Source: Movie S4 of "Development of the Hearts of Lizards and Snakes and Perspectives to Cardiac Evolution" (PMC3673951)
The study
The authors follow the growth and anatomy of the heart in embryos of the corn snake (Pantherophis guttatus) and of some lizards, mainly with stained sections and 3D reconstructions, and compare them with other vertebrates. They also film beating hearts in corn snake embryos.

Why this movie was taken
It is one of a set showing the beating heart at 10 and 20 days after egg laying, from the right, ventral and left sides. This one is a 20-day embryo (hatching is at about 60 days) seen from the right. No treatment, stain or fluorescent marker is described; the view appears to be an ordinary colour image, in a single panel. Labels in the opening frame mark the ventricle, right atrium, sinus venosus (the systemic venous inflow to the right atrium) and mot (myocardial outflow tract, downstream of the ventricle); they are absent from the last frame. Dark instruments are in view. No clock or scale bar is visible in the frames supplied, and frame interval and scale are not stated.

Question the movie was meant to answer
Which parts of the heart and its systemic inflow move during a beat, and how are their movements timed relative to each other?

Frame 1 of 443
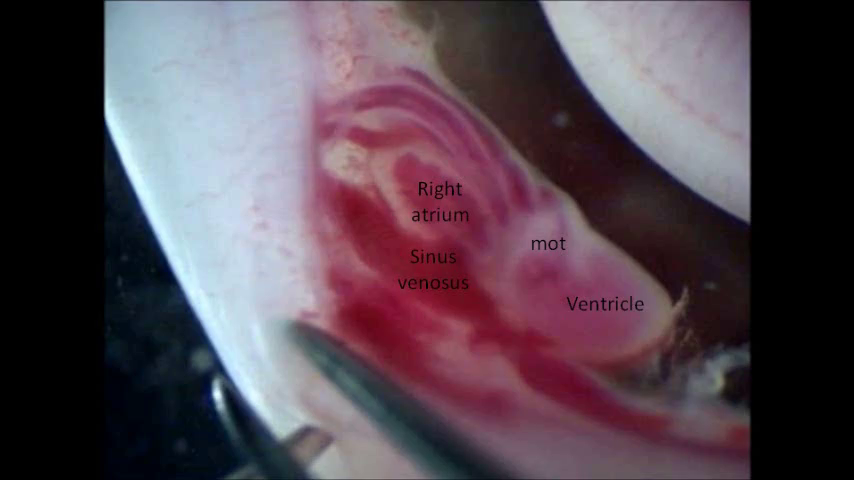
The heart of this 20-day corn snake embryo, about a third of the way to hatching, is laid out as a chain of blood-filled chambers. Systemic veins drain into the sinus venosus, which empties into the right atrium. The atrium fills the ventricle, and the ventricle ejects through the myocardial outflow tract (mot) into the arterial arches. In adult anole lizards and pythons the pacemaker lies at the sinuatrial junction: the impulse spreads back over the sinus toward the veins, and reaches the atrium only after a delay that lets the sinus contract first [PMC5532247]. A further atrioventricular delay lets the ventricle fill. The movie tests whether this embryo's sinus and nearby veins actively narrow in that order, or are only passively stretched and emptied.

Haemoglobin provides the contrast, so each chamber's colour reports how much blood it holds. The sinus venosus and the large vein running past the ventricle, probably the posterior caval vein, are deeply filled. The right atrium holds a smaller pool inside a paler border, and may be partly emptied. The ventricle contains blood behind a translucent wall, while the mot is paler, suggesting little blood or thicker wall. Curved vessels headward of the mot, probably the arterial arches, also carry blood. One frame shows blood in every compartment but neither flow nor the phase of the beat.

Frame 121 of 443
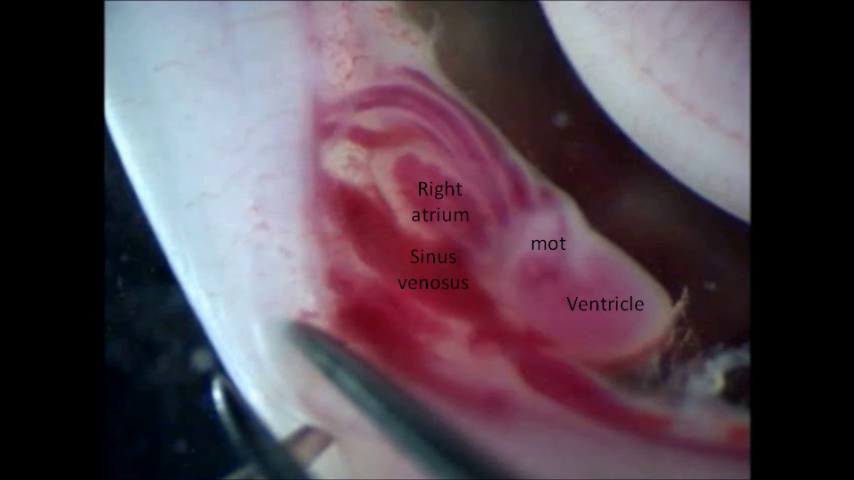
The heart shows no contraction or filling over this interval. The ventricle keeps the same outline and blood content, the mot stays equally pale, and the right atrium holds the same small pool beside an unchanged, deeply filled sinus venosus. The large vein past the ventricle is equally still.

A beating heart would not return to exactly the same phase in every chamber throughout, and even the instruments and loose particles around the embryo stay fixed, so this is one still image held while the labels are shown. The stillness therefore says nothing about heart rate, cardiac arrest, or whether the sinus venosus contracts before the atrium.

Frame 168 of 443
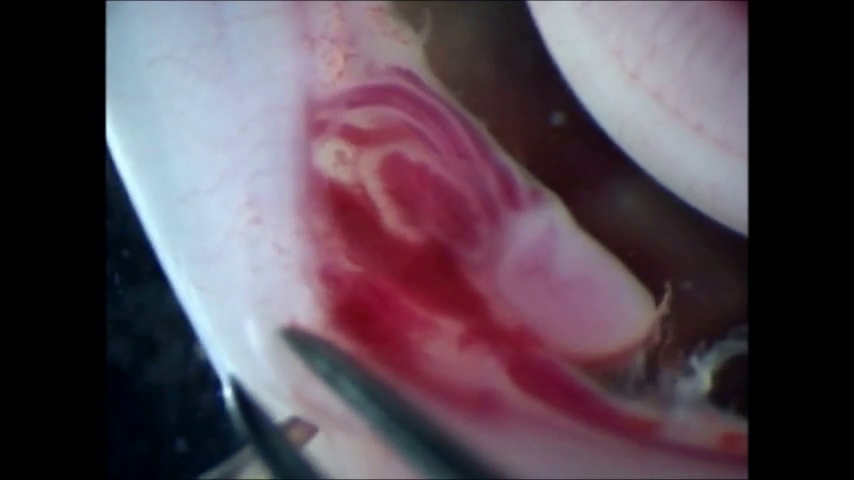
The heart is beating: the ventricle ejects its blood while the right atrium refills. Once the labels clear, the ventricle is already partly through ejection and pales steadily, losing about half of its colour signal within some 15 frames as contracting muscle expels haemoglobin-rich blood. The mot pales with it and its wall becomes whitest as the ventricle finishes, so it too is emptying and probably closing. The ventricular outline shrinks little, so colour is the better evidence of emptying. Meanwhile the atrial pool deepens slightly and lengthens within its pale border, so slow atrial filling overlaps ventricular systole. With the atrioventricular passage probably closed, blood from the sinus venosus can collect in the relaxed atrium.

The sinus venosus and the large vein stay deeply filled, with no clear narrowing. That fits a reservoir feeding the atrium, but does not show whether their walls contract. The embryo and instruments shift slightly by the end, so small wall displacements are unreliable.

Motion begins exactly as the labels vanish, confirming a held opening image.

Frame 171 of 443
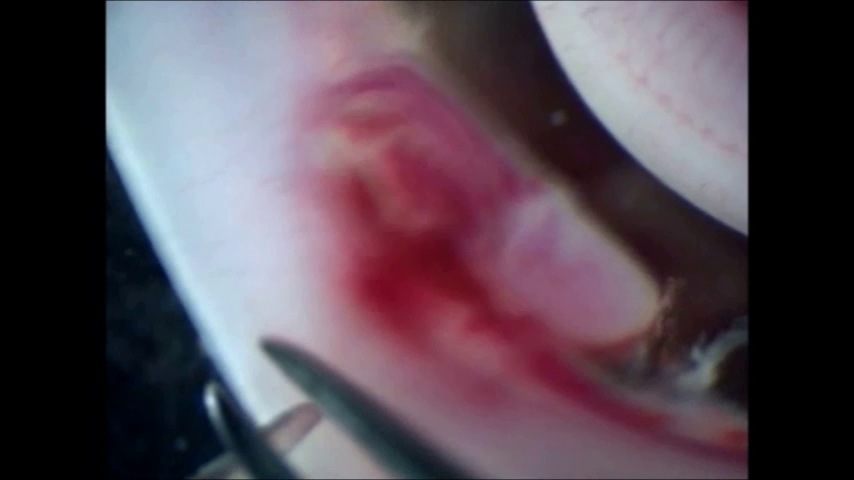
The heart shows no clear new phase of the beat here: the ventricle stays pale and mostly emptied, and the right atrium keeps its full blood pool while it remains clearly visible. This fits continued late systole, or the brief relaxation before the ventricle refills, with blood held in the atrium. The sinus venosus and large vein also stay filled, without a visible contraction.

The abrupt change at the end is probably mechanical. As the instrument shifts, a translucent sheet, most likely body wall that was being held back, seems to slide over the atrium, sinus venosus and arterial arches. Their margins blur and whiten together, while the more exposed ventricle and the instrument stay comparatively distinct, which argues against a simple loss of focus. The apparent narrowing of the inflow region and the fading of the atrial border therefore cannot be read as contraction, and atrial and sinus timing is unreliable while they are covered.

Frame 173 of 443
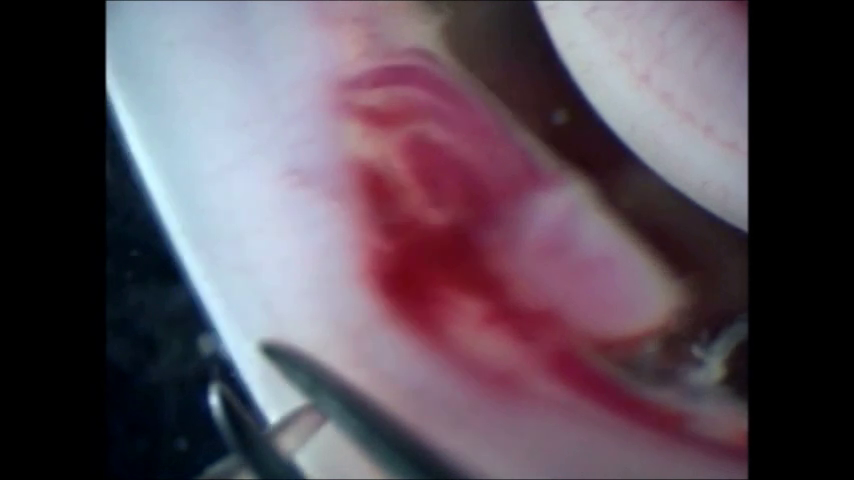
The heart stays in much the same phase. The ventricle remains pale, with only a diffuse central blush of blood, while the right atrium and sinus venosus remain deeply filled. This fits late systole or early relaxation before clear refilling, but so short an interval cannot separate the two. No wave of narrowing passes from the sinus venosus to the atrium.

What changes is the embryo's position. The trunk shifts abruptly as one piece, carrying the heart and large vein with it, while the nearer instrument tip and the neighbouring vascularised surface hardly move. The embryo has probably rolled, either as the pull on the body wall was released or through a spontaneous trunk twitch.

The margins of the atrium, sinus venosus and outflow vessels sharpen while the ventricular apex softens, so focus is also changing. Even as the inflow sharpens, smooth body wall still lies over the part of it nearest the embryo's back, where a deep pool was exposed before. That supports the body wall having slipped back over the inflow, with blur and tilt added to it.

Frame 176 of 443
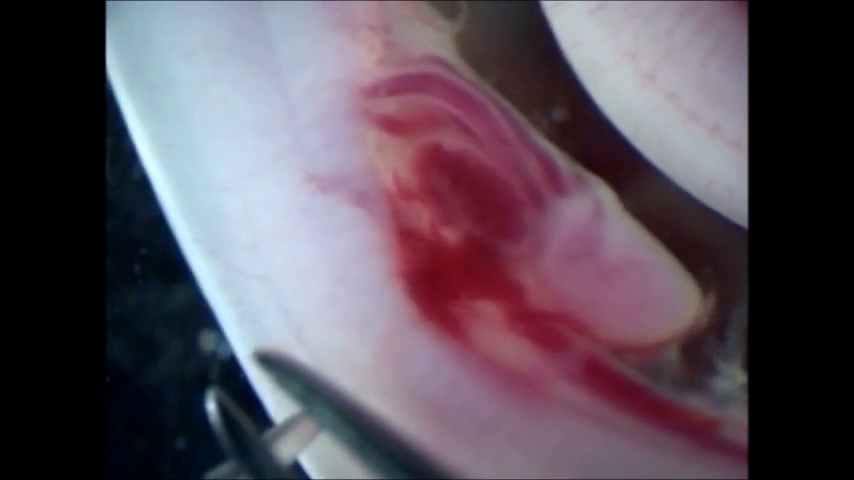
The right atrium swells while the ventricle is still empty. The ventricle stays pale with only a weak central blush, but the slender atrial pool becomes a broad, dark, lobed one within a few frames. Sharper focus exaggerates the change, yet the pool is wider than when it was last seen in focus, so a quick, late step of atrial filling is likely. Blood-filled channels with distinct pale walls run from the ventricular base toward the arterial arches, so the arterial side still holds blood while the ventricle is nearly empty.

The sinus venosus remains dark, though its band between atrium and ventricle looks thinner as the atrium broadens. That is what a sinus contraction would give, but the body wall and the whole embryo are moving, so it cannot be counted as one. A paler stretch also separates the sinus from the large vein beside the ventricle; this could be local narrowing of the vein or overlying tissue coming into view.

The trunk, atrium, outflow vessels and ventricular apex now sharpen together as the embryo drifts slightly, so a general focus change contributes.

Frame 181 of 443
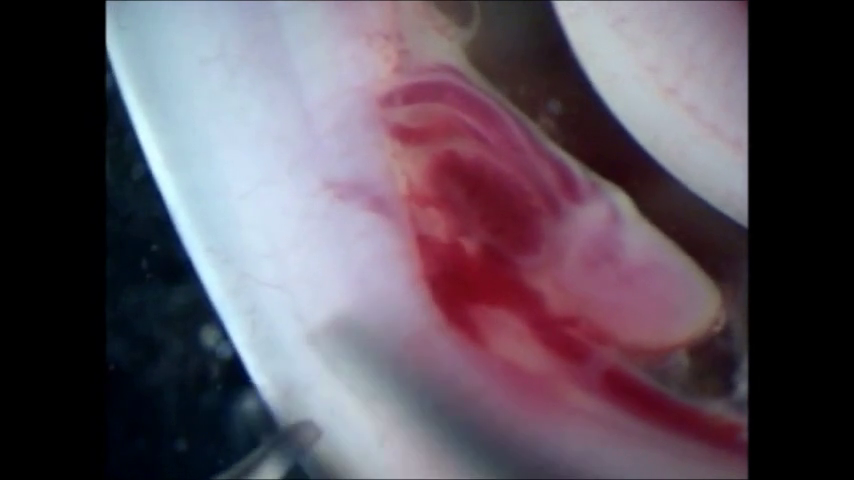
The heart remains between ejection and clear refilling. The right atrium keeps its broad, dark pool, and the ventricle stays pale apart from a slightly deeper blush near its base. That blush might be the first blood entering, but it is faint, and without a matching loss from the atrium it does not establish that filling has begun. The arterial channels still hold blood, so the contrast between full atrium and nearly empty ventricle has lasted across several samples. Atrial contraction, which would be expected to reverse it, has not yet appeared.

The sinus venosus stays full, and the paler stretch between it and the large vein persists, moving with the tissue. It is therefore more likely overlying tissue or a lasting narrowing than the passing constriction I considered earlier.

The trunk and heart drift together as the instruments lift out of focus, probably because their hold has changed, so this displacement is passive rather than cardiac wall motion.

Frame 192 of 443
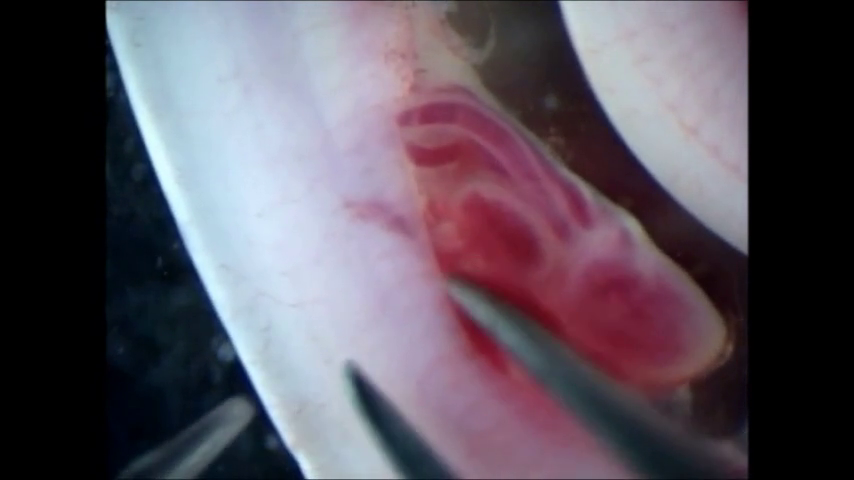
The right atrium is now contracting and filling the ventricle, the reversal I was waiting for. The atrium's broad, lobed pool draws in to a compact oval, with a wider pale rim where wall muscle has probably shortened and thickened. As the pool shrinks, the ventricle deepens from a faint basal blush to a dark, blood-filled body extending toward the apex. Loss from one chamber matched by gain in the next makes transfer through the atrioventricular passage a much better explanation than focus or lighting. The left atrium, not clearly visible here, probably contributes too.

The ventricle gains blood without obvious bulging, perhaps because blood enters spaces between its trabeculae. The arterial channels still hold blood, and no ejection is evident yet.

The sinus band beneath the atrium plumps up and darkens while the atrium is still broad, as if refilling ahead of atrial contraction, but the returning forceps lie against it and then cover much of it and the large vein. Its later apparent narrowing is therefore no evidence of contraction, and whether the sinus contracts before the atrium remains untested.

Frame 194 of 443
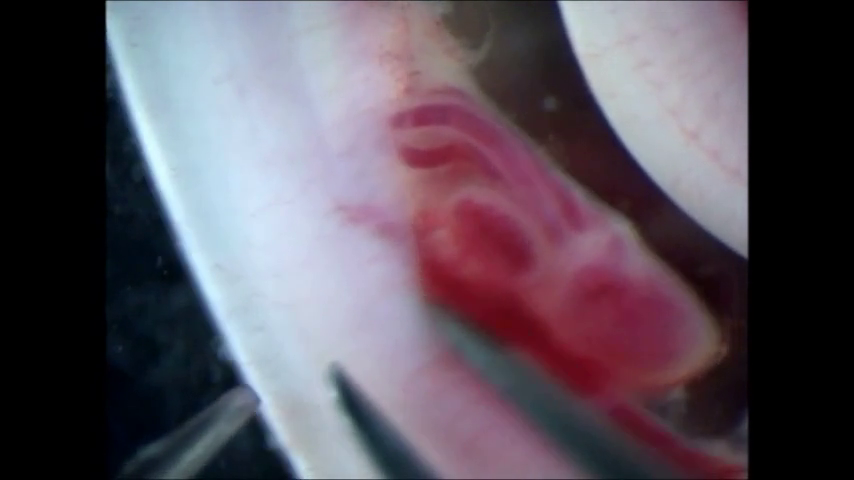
The heart is near the end of ventricular filling: the ventricle holds its newly received blood out toward the apex, and the right atrium stays drawn in to a compact oval inside its wide pale rim. The atrial pool changes little, so most of the visible transfer has already happened. The ventricle looks slightly more even and softer, but its margins blur at the same time, so this is not evidence of ejection. A pause here would fit the atrioventricular delay, though the interval is too short to measure it.

The inflow side is now easier to see. As the forceps shift away from the heart, a broad, dark, blood-filled band appears beneath the atrium and beside the ventricle, with the large vein continuing tailward. Uncovering explains this better than sudden venous refilling. It shows that the systemic inflow still holds much blood after the atrium has contracted, but whether the sinus venosus contracted first remains unknown.

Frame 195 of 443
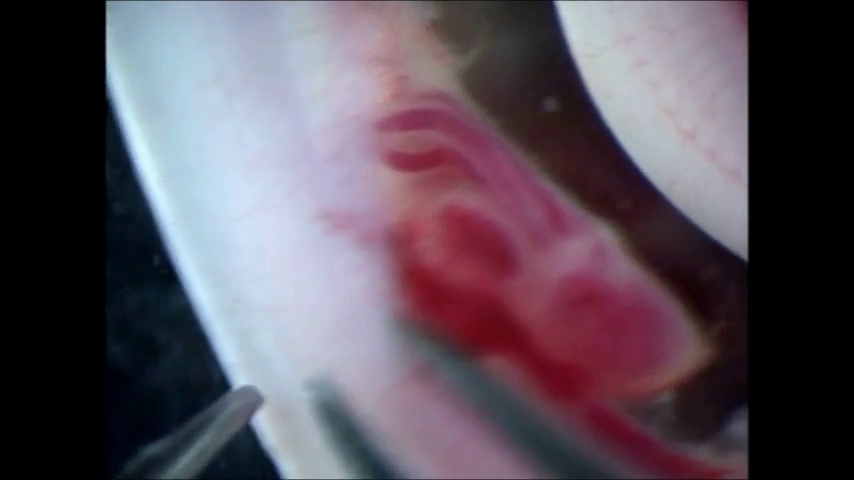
The heart shows no clear new phase: the ventricle still holds its blood out toward the apex, and the right atrium remains a compact oval within its pale rim. This fits the end of ventricular filling, before visible ejection. The arterial channels also keep their blood and spacing, so nothing yet signals a pulse leaving the ventricle.

The systemic inflow looks broader beneath the atrium, with a continuous, deeply filled path from the sinus venosus region past the ventricle into the large vein. Venous return may be refilling it, but the forceps blade is withdrawing from this margin, so further uncovering explains most of the change. The paler stretch I noted earlier between sinus and vein is not evident now, which favours overlying tissue or an instrument effect over a lasting narrowing.

The trunk, heart and vessels slide together toward the embryo's back as the forceps blades blur, so this displacement is probably handling, not cardiac wall motion.

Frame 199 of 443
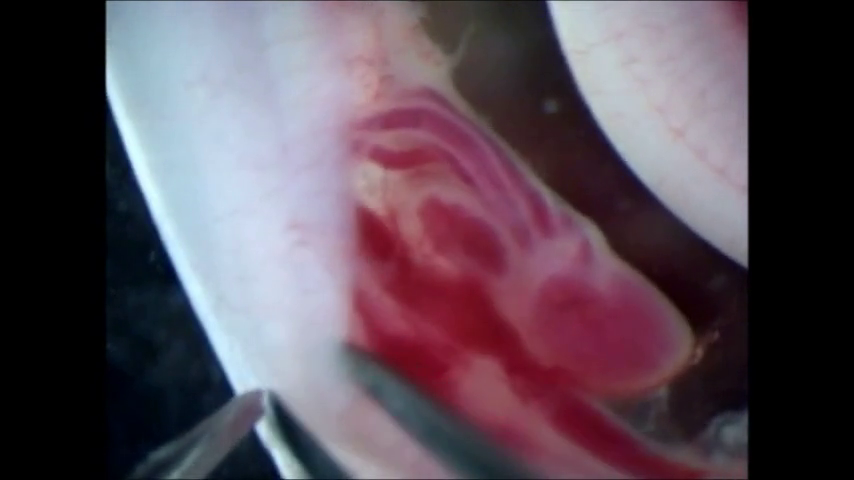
The heart stays at the end of ventricular filling: the ventricle remains evenly blood-filled to its apex, and the right atrium keeps its compact oval pool within a pale rim. The arterial channels sharpen but do not clearly widen, so ejection is still not evident. The atrium's slightly notched outline may reflect ridges of its muscular wall coming into focus.

The systemic inflow is being exposed. The forceps blade draws the body wall toward the embryo's back, progressively revealing a separate dark pool behind the atrium and a second blood-filled channel beneath the main inflow band. The pool is probably part of an anterior caval vein or the sinus venosus itself; the second channel may be another tributary. My last note's single continuous inflow path was therefore too simple.

Because these spaces appear step by step at the retreating tissue edge, uncovering explains them better than venous refilling. Their walls can now be followed for sinus contraction, though none is evident yet.

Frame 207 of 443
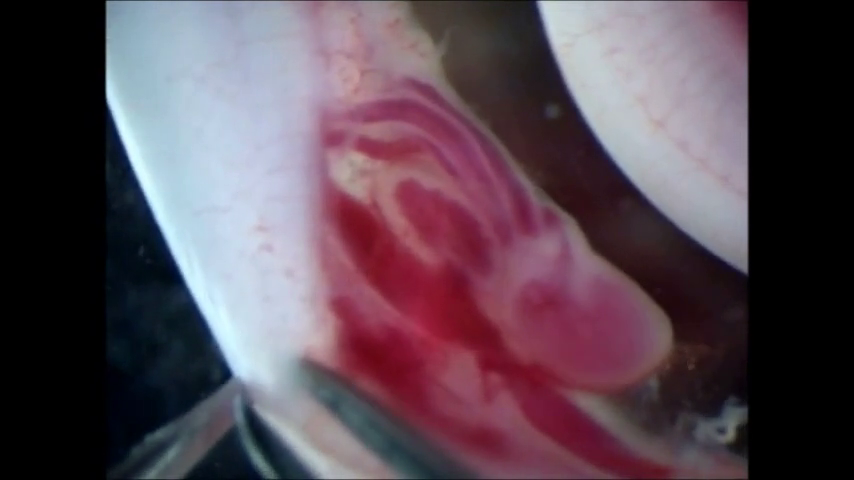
The ventricle is probably starting to eject. Its blood was nearly even out to the apex, but over the later steps the apical half pales while a darker patch remains near the base, as expected if contracting muscle squeezes blood from between the trabeculae toward the outflow. The outline barely shrinks, and the arterial channels do not clearly widen, so the pulse itself is not seen. The right atrial pool lengthens slightly within its pale rim, which would fit early refilling during ventricular systole, although sharper focus contributes.

As the body wall is drawn further back, the dark pool behind the atrium proves continuous with the broad inflow band beside the ventricle. It is therefore probably an anterior caval vein joining the sinus venosus, with a pale wall separating it from the second channel. The link to the large tailward vein looks narrower, but traction on the tissue could cause this. No travelling constriction shows sinus contraction.

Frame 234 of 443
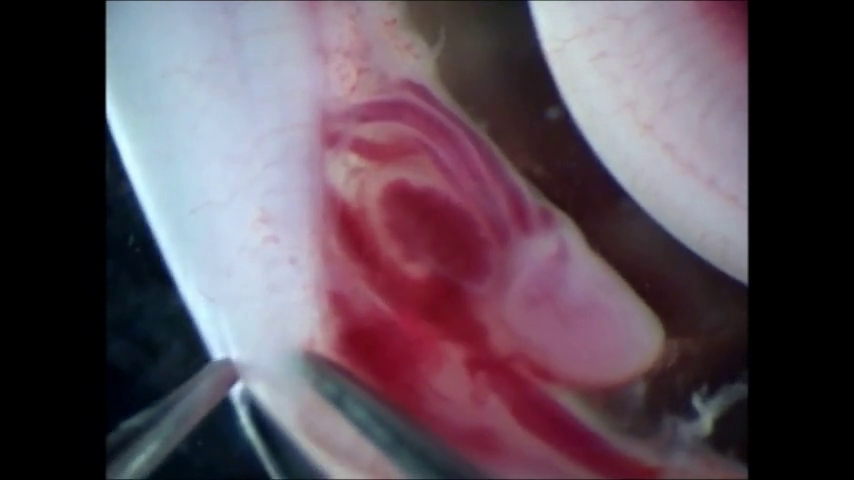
The ventricle completes its ejection, and the right atrium then refills in two phases. Ventricular paling spreads from the apical half to the base until only a faint basal blush remains, confirming the ejection I suspected last time. The outline shrinks only slightly, so most of the expelled blood probably came from spaces between the trabeculae. The mot follows: its blood streak thins almost to nothing and its wall is whitest as the ventricle finishes, then a small dark lumen reappears near the arteries while the ventricle is still empty. The mot therefore probably closes at the end of ejection and then relaxes. The arterial channels show no clear widening.

The right atrial pool grows slowly at first, while the ventricle is emptying, then broadens quickly in the last step. In that same step the sinus venosus band beside it begins to narrow. With the forceps holding the body wall nearly still, this paired loss and gain is the best hint so far that the sinus contracts to top up the atrium before atrial systole. However, the swelling atrium could instead be compressing or covering the sinus. The large tailward vein stays filled.

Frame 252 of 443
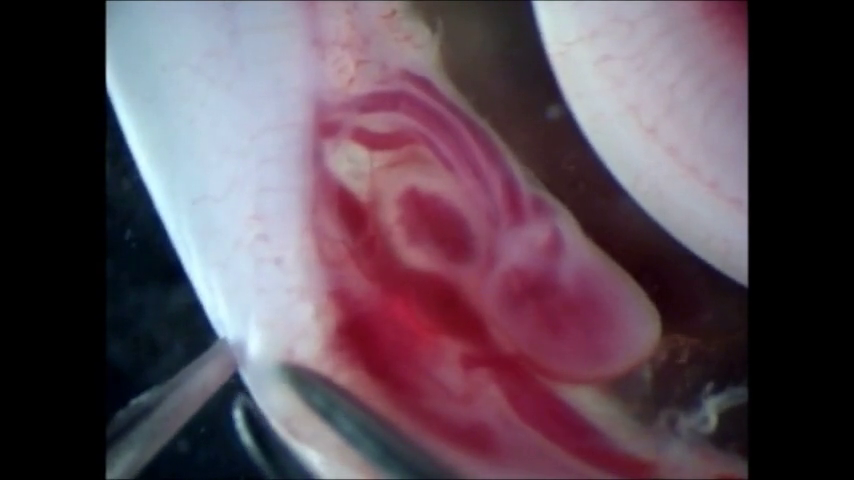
The heart passes from atrial filling into atrial systole, and the sinus venosus runs ahead of the atrium. At first the sinus band beneath the atrium, and the space behind the atrium that is probably an anterior caval vein, keep narrowing and paling while the atrium swells to its fullest. The sinus band then darkens and widens again, starting about five frames before the atrium begins to shrink. Only after that does the atrium draw in quickly to a compact oval inside a thick pale rim, its shortened muscle, about twelve frames after the sinus began to narrow. As it shrinks, blood enters the pale ventricle near its base and spreads toward the apex. The caval space refills only once the atrium is shrinking.

A sinus refilling beside a fully swollen atrium weakens the compression explanation I left open, and favours active sinus contraction followed by relaxation. Compression remains possible for the caval space, whose recovery follows the atrium's. No wave is seen travelling along the inflow: both parts narrow within about a frame of each other.

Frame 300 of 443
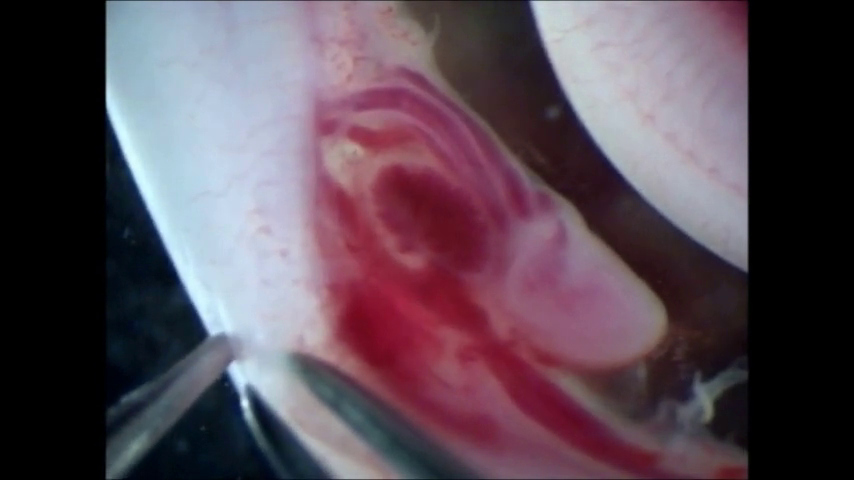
The heart runs through another ventricular ejection and late atrial filling, and the sinus venosus again empties as the atrium expands. The ventricle first fills to its darkest, then pales from the apex toward the base until only a faint basal blush remains. The mot's thin blood streak fades with it, leaving a white wall at the end of ejection, and reopens while the ventricle is still empty, as in the previous beat. The right atrium lengthens slowly during ejection, while the sinus band beneath it and the probable anterior caval vein behind it remain dark and full.

Once the ventricle is pale, the atrium broadens abruptly into a large, dark oval. The sinus band narrows and pales, as does the caval space, while the large tailward vein stays filled. Repetition at the same phase, 58 frames after the previous beat, makes chance shifts from the forceps unlikely and supports a sinus contraction that tops up the atrium before atrial systole. The caval space may be the right sinus horn, which is muscular and valve-guarded in anoles and pythons [PMC5532247], or it may merely drain. Compression by the swelling atrium could still contribute.

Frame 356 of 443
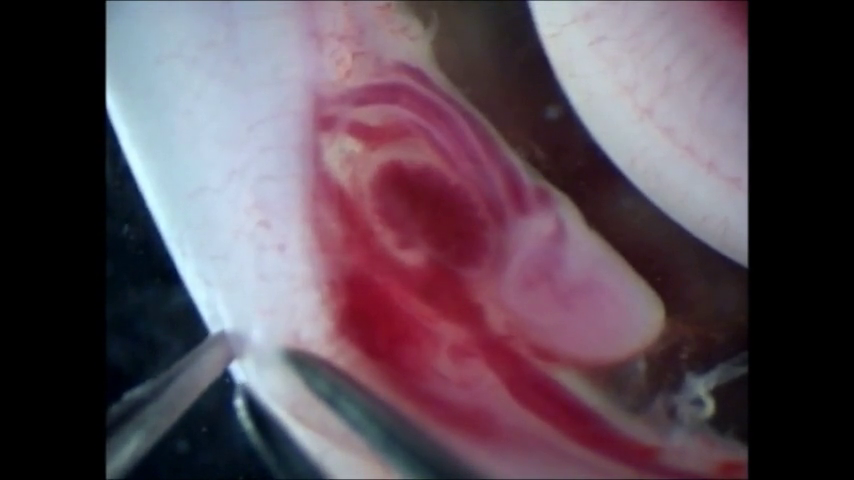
The heart completes one full beat and returns almost exactly to its starting state: full right atrium, pale ventricle, narrowed sinus venosus. The atrium empties first, shrinking to a compact oval as the ventricle darkens from base to apex. The ventricle then ejects more gradually, paling until only a basal blush remains, while the atrial pool slowly lengthens and becomes lobed. The mot pales with the ventricle and whitens at the end of ejection.

The sinus band begins to darken and widen about five frames before the atrium starts to empty, and the probable anterior caval vein follows as the atrium shrinks. Both then stay full throughout ejection, acting as a reservoir. Only late in the interval, with the ventricle already pale, do both narrow and pale as the atrium abruptly swells. This third occurrence begins 58 to 59 frames after the last, a regular rhythm. Slow passive filling followed by a sudden transfer, with the sinus recovering before the atrium shrinks, fits sinus contraction just before atrial systole better than compression. The tailward vein stays filled, narrowing by only about a tenth as the sinus narrows, which could be a pull from its neighbours.

